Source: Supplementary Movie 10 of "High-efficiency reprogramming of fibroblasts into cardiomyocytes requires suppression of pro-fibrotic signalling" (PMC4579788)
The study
The authors use retroviruses to force expression of heart transcription factors, with or without muscle microRNAs, in mouse embryonic and adult fibroblasts. They test how drugs and a growth factor acting on pro-fibrotic signalling (TGF-β and ROCK pathways) affect conversion into cardiomyocyte-like cells.

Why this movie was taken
It belongs to the tests on adult fibroblasts. The cells are adult tail-tip fibroblasts (ATTFs) from C57BL/6 mice more than 6 months old, infected with GHMT2m (GATA4, Hand2, Mef2C, Tbx5 plus miR-1 and miR-133) and treated with A83-01, an inhibitor of TGF-β signalling (0.5 µM in the matching experiment). The culture is at about 3 weeks. Single panel, greyscale transmitted light (it looks like phase contrast), no fluorescent marker. Filmed on an inverted microscope with a CCD camera at 25 °C. Frame interval, playback speed and scale are not stated; no untreated control is shown in this file.

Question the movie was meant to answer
Does any cell in this culture contract without being stimulated, and if so, where in the field and with what rhythm?

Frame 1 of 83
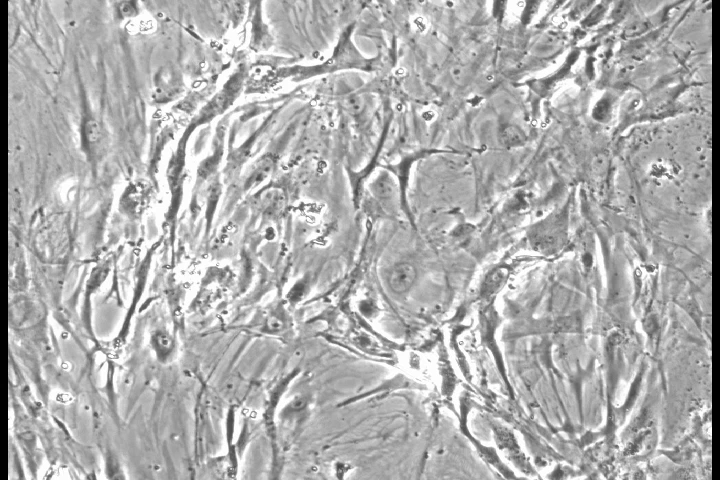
This culture is a mixed sheet of adult tail-tip fibroblasts about three weeks after GHMT2m infection, and the question is whether any cell in it has acquired a self-triggered heartbeat. Fibroblasts normally pull slowly and steadily on their surroundings through actomyosin stress fibres. A beating cardiomyocyte instead needs sarcomeres, an excitable membrane and calcium release and re-uptake that repeat with each beat. GATA4, Hand2, Mef2C and Tbx5, with miR-1 and miR-133, are meant to install that programme. A83-01 blocks the TGF-β type I receptor, relieving a pro-fibrotic signal that probably holds adult cells in a fibroblast or myofibroblast state.

The cells are crowded and visibly heterogeneous. Many remain broad and thin, some with straight fibrils that are probably stress fibres, and one central cell displays a large round nucleus with clear nucleoli. Among them run narrower, thicker, phase-dark cells, some aligned into long strands, beside granular clusters that may be stressed or dying cells. Elongation alone does not identify a cardiomyocyte, since fibroblasts align too, and no sarcomeres are resolved here. A single frame cannot show contraction; the test is whether a cell shortens and relaxes repeatedly, dragging its neighbours, rather than drifting or crawling.

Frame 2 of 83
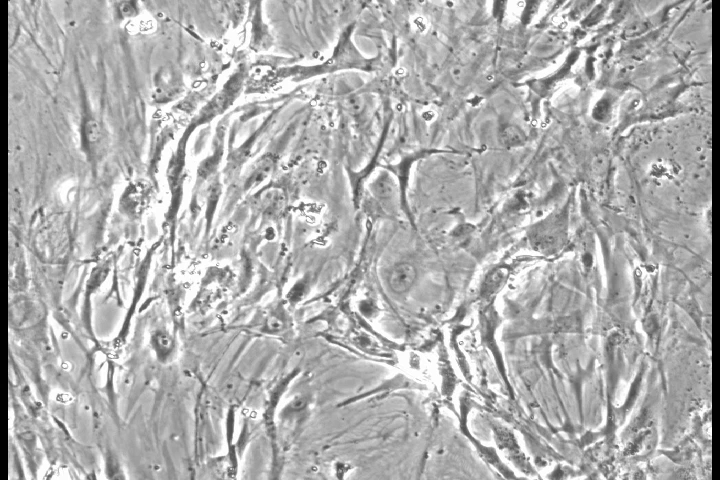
One attached cell probably relaxes between these two frames. The curved, phase-dark cell beside the broad central cell starts with its upper end drawn slightly toward its own body, then springs back outward to rest against a dark, granular neighbour. The shift is tiny, about 1–2% of the broad cell's nuclear diameter, but it is local: the long phase-dark strand, the broad fibroblast-like cells and the central nucleus do not move. If this is the end of a beat, calcium is being pumped back into its stores and myosin is letting go, so the stretched surroundings pull the cell out again. The step alone cannot exclude a single slip of an adhesion.

The faint ring beside the flat, mottled cell also shifts a little, as does other loose debris. Stillness elsewhere does not count against reprogramming, since a beating cell spends part of each cycle relaxed and the frame interval is unknown.

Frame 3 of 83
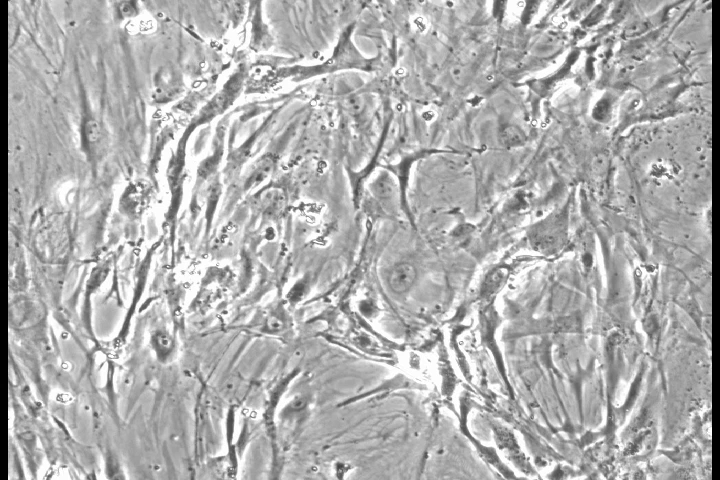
The attached cells are mechanically quiet for this interval, with no contraction visible. The curved cell that has just moved is at rest, and the long phase-dark strand keeps its length and curvature. A contracting cell attached to this crowded layer should pull on the cells and fibrils around it, and none of them is clearly displaced.

The bright crescent of the blurred ring beside the flat, mottled cell shifts again, but it is not alone: a blurred streak near the curved cell and loose debris elsewhere also change in the same step. The ring is probably a rounded, loosely attached or floating body above the focal plane, such as a shed or dying cell. A slight movement of the medium would shift all these bodies together, without any myosin-driven shortening. Contraction should instead move a firmly attached cell and its neighbours, and then reverse.

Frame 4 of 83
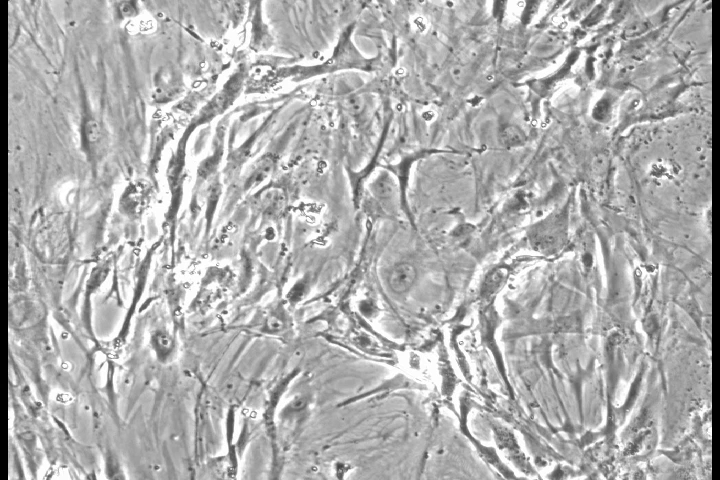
A small contraction is probably starting in the lower half of the curved, phase-dark cell and the narrow strands beside it. They begin to creep along their length toward the curved cell's body, while the long phase-dark strand, the spindle-shaped fibroblast and the broad central cell stay in place. Movement confined to one attached group fits force made within that group, as when calcium lets myosin shorten a cell against its neighbours. It is still very slight, and one step cannot separate a beat from slow fibroblast traction; it would have to grow and then reverse.

The blurred ring changes as well, again without any movement of the cells it overlies and together with other loose debris. That still fits a loosely held body carried by the medium better than a twitch.

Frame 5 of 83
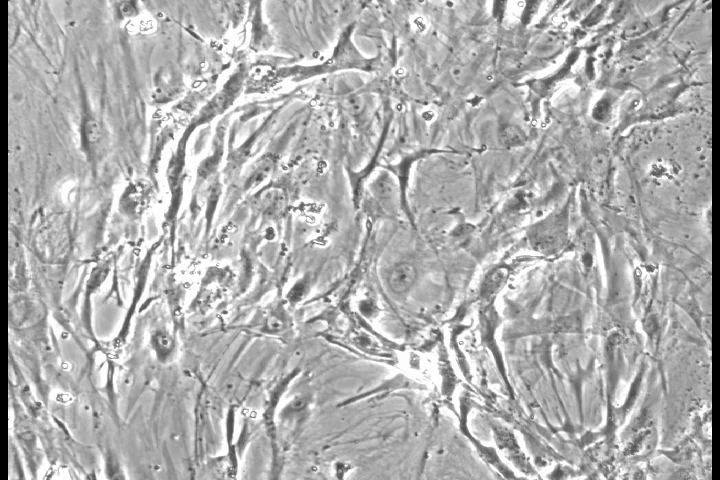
The lower half of the curved cell is now contracting visibly, if weakly. The narrow strands beside it have been drawn up toward its body, and the distance along them is about 1% shorter than at rest. The rest of the attached layer, including the long phase-dark strand, the mottled cell and the spindle-shaped fibroblast, is not displaced. Local shortening of this kind would follow calcium-activated myosin pulling on sarcomeres or on stress fibres, and the movie cannot tell which. Relaxation has not yet been seen, so this is a candidate beat, not a proven one.

The blurred ring reverses its shift in this step, and loose debris far from it reverses too. A common movement of the medium explains this without any contraction of the ring, and the cells underneath it show no pull.

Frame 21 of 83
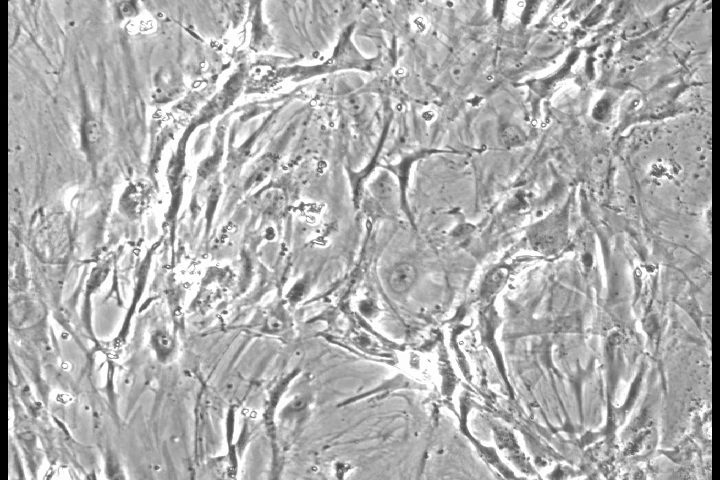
Several attached cells are contracting one after another, without applied stimulation and away from the ring. The curved cell's lower half finishes relaxing, which completes its first beat. After a quiet spell, spindle cells below the broad central cell shorten in frames 12–15: the two sides of their junction are drawn together by about 1% across the group, and a dark island in the bright gap between them vanishes and returns. A weak pull follows at the curved cell's upper end, and then its lower half shortens again and is still contracted at frame 21. Ends that converge and then spring back indicate internally made force, probably calcium-triggered; calcium itself is not visible.

The timing differs between sites, as expected if separate cells trigger themselves or are only weakly coupled.

The ring-like body does sway about every four frames, but blurred bodies and debris across the field sway with it. This supports my earlier explanation of a loose body moved by the medium. The mottled cell beside it does not contract.

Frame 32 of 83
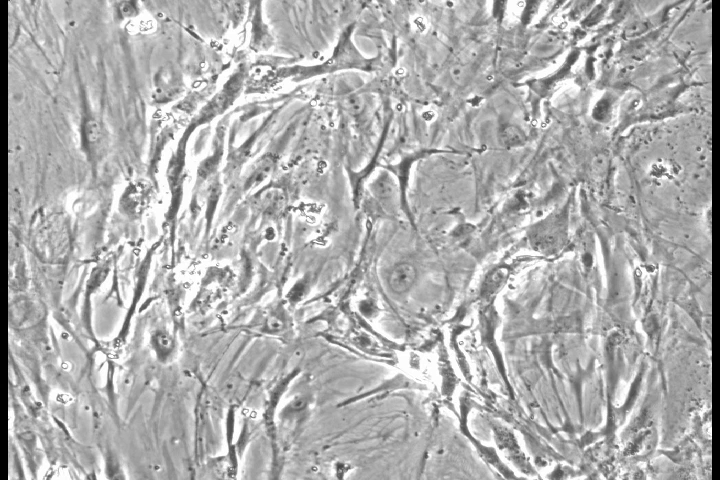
The contractions continue but move to another cell. The curved cell's lower half relaxes and shortens once more around frames 25–27, soon after its previous beat, and a branch of the strand running away from the junction twitches at 25–29, with its strongest movement at frame 28. By frame 32 both have returned to rest and the attached layer is still. Movement that recurs in the same cell after unequal gaps suggests an irregular trigger, such as spontaneous calcium release or unstable membrane firing, more than a steady pacemaker; the movie cannot tell which.

The spindle cells that shortened earlier, the long strand and the broad fibroblast-like cells do not visibly contract. The long strand's steadiness could mean a resting phase, missing contractile machinery or poor gap-junction coupling.

The ring-like body goes on swaying in step with other loose debris, so it reports movement of the medium and not a beat.

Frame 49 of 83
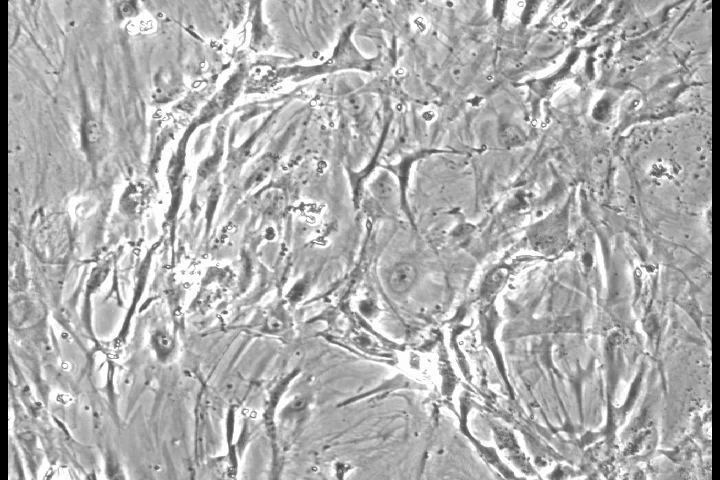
This interval contains the strongest contractions so far, and they involve several attached cells in close succession. The spindle cells below the broad central cell pull twice, near frames 37 and 40. The curved cell's upper end is then drawn first toward its own body and, at frame 44, sharply toward the dark, granular neighbour, by about 5% of the broad cell's nuclear diameter. The strand leaving the junction shortens by about 3% at frame 45, its two ends moving toward each other. From frame 48 the upper, curved part of the long phase-dark strand also begins to contract.

This order could reflect an activation passed between touching cells, stretch of one cell by the next, or chance overlap of independent rhythms. The earlier contractions did not follow the same sequence, so firm coupling is not shown. The curved cell's upper end and the strand from the junction spring back by frame 48–49, consistent with calcium re-uptake and myosin release.

The ring-like body keeps swaying with debris elsewhere, so its changing outline needs no contraction.

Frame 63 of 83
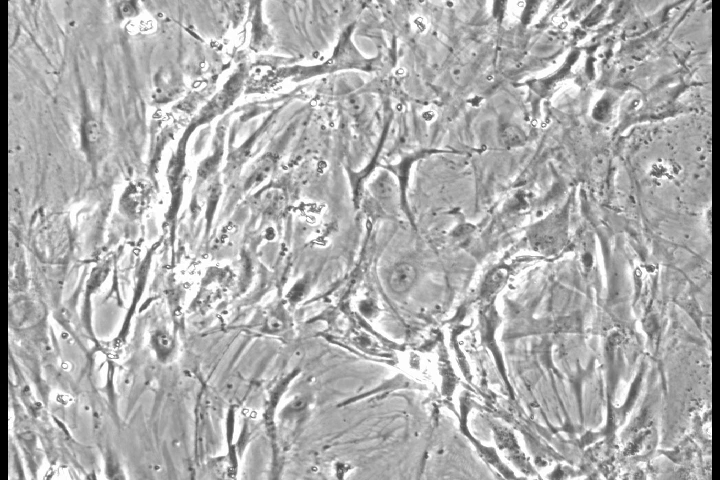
The long phase-dark strand, quiet until just before this interval, now contracts and relaxes. Its upper, curved part is drawn inward toward the bend, strongest at about frame 51, and has returned by about frame 56. The curved cell's lower half beats at nearly the same time, shortening by about 1% at frame 52. These cells lie far apart with still cells between them, so the overlap is probably coincidence. The layer is then quiet until the curved cell is pulled again at frames 62–63, this time with its upper end drawn toward its own body.

Elongated cells that shorten and recover suit functional reprogramming, but they do not prove cardiac identity. Mef2C, miR-1 and miR-133 also act in skeletal muscle, and cultured myofibroblasts make small periodic contractions linked to calcium oscillations [PMC3653915]. Without the frame interval, speed cannot separate these. Without an untreated control, the activity cannot be credited to A83-01.

The ring-like body still sways with the loose debris, and the mottled cell beneath its edge shows no pull.

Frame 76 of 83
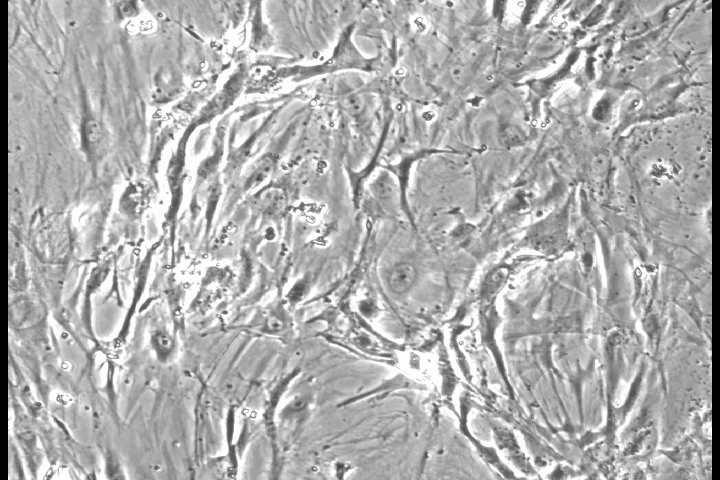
The curved cell is contracting again after a long rest. Its pull at the start of this interval relaxes within a few frames, the attached layer then lies almost still until about frame 74, and by frame 76 its upper end is once more being drawn toward the dark, granular neighbour. This is the same direction as its strongest earlier beat, so the same contractile site has probably fired again. The lower half is joining in. The long strand, which contracted once in the previous interval, stays relaxed, as do the spindle cells below the broad central cell.

Long, unequal rests between brief contractions suggest a trigger that often fails or fires late, as in an immature excitable cell or one with only occasional calcium release. Cooling to 25 °C could slow it further. Neither membrane voltage nor calcium is reported here.

The ring-like body's change of outline matches the sway of loose debris and its slow drift past the mottled cell; it says nothing about contraction or cell death.

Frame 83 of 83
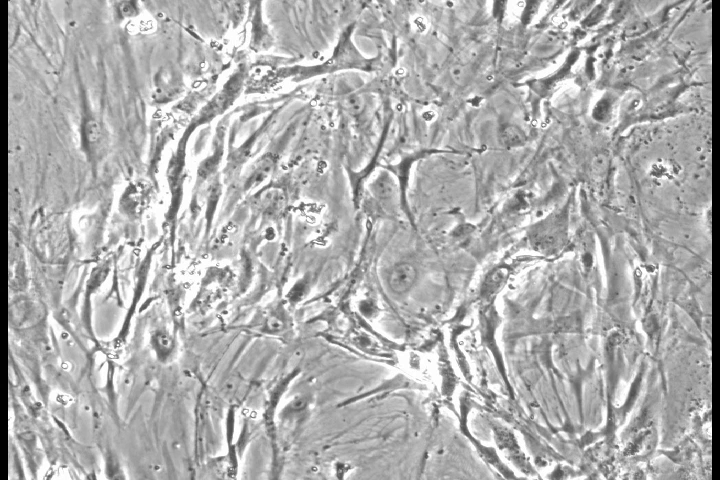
The curved cell completes another beat before the movie ends. Both its halves are contracted at frame 77, the lower part about 1% shorter than at rest, and both are nearly back in place by frame 81. The spindle cells below the broad central cell give a weak pull at frames 78–82, just after it. The long strand and the spindle-shaped fibroblast are still. Contractile cells can therefore still recover at the end, with no clear sign of arrest, although too few beats are seen to judge fatigue.

This answers the movie's question: several attached, elongated cells contract without applied stimulation, briefly and irregularly. Most cells do not, probably because conversion is uneven; when separate retroviruses carry the factors, only a minority of cells express all of them [PMC6482135]. A few muscle progenitors carried over from the tail tissue are another possible source. Sarcomere staining, calcium imaging and lineage tracing would be needed to establish the beating cells' identity and origin.

The ring-like body ends displaced, still swaying as other loose debris does.

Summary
Several attached, elongated cells in this culture contract briefly and relax without applied stimulation, while most of the sheet stays still. The curved, phase-dark cell beside the broad central cell is the most active, pulling repeatedly from frame 1 to frame 78. Spindle cells at the junction below the broad cell contract around frames 12–15 and 35–42, the strand leaving that junction around 25–29 and 43–47, and the upper part of the long phase-dark strand once, around 48–55. Each pull lasts about three to eight frames. Movement is small, at most about 5% of the broad cell's nuclear diameter, with local shortening of about 1–3%. Opposite ends move together and spring back, as expected when myosin shortens a cell and then lets go. Calcium-triggered sarcomere shortening would explain this, but neither calcium nor sarcomeres are visible.

The ring-like body beside the mottled cell is not evidence of a beat. It sways about every four frames, but loose bodies across the whole field sway with it, while the attached cells do not share that rhythm. It also drifts past the mottled cell by about one diameter of the broad cell's nucleus. Movement of the medium, or of the dish, explains it.

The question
Yes, cells contract without applied stimulation. The active sites are the curved cell and its neighbouring strands, the spindle cells and strand meeting at the junction below the broad central cell, and the upper long strand. The rhythm is irregular: the curved cell's lower half pulls most clearly near frames 5, 21, 27, 52 and 77, and its upper end moves toward the granular neighbour most strongly near 44 and 77. The four-frame rhythm belongs to floating debris and is not a beat rate. A true rate cannot be given without the frame interval. The contractions do not establish cardiac identity, and with no untreated control they cannot be credited to A83-01.

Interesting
First, contractions cluster in frames 35–55, passing from the junction cells to the curved cell, the strand and finally the distant long strand. Touching cells may be partly coupled through gap junctions or pulled into action by stretch; the long strand's timing is probably coincidence. I am confident of the order, unsure of the link. Calcium imaging at higher speed, with a gap-junction blocker, would test it.

Second, the same cell rests for very different times between pulls. Immature excitability or erratic calcium release could cause this, and so could two independent contractile cells within the curved group, because its upper end is pulled in opposite directions at different times. Membrane outlines with a calcium dye would separate these. Myofibroblasts also show small periodic contractions, in one study linked to calcium oscillations roughly a minute apart [PMC3653915], so a recorded frame interval and α-actinin staining matter.

Third, the broad central cell stays still although contracting cells lie on two sides of it. Its large round nucleus could mark a senescent or polyploid adult fibroblast, a state that might resist conversion. My confidence is low from one cell. Senescence-associated β-galactosidase, DNA content and viral factor staining, compared with cardiac markers across many cells, would test this.

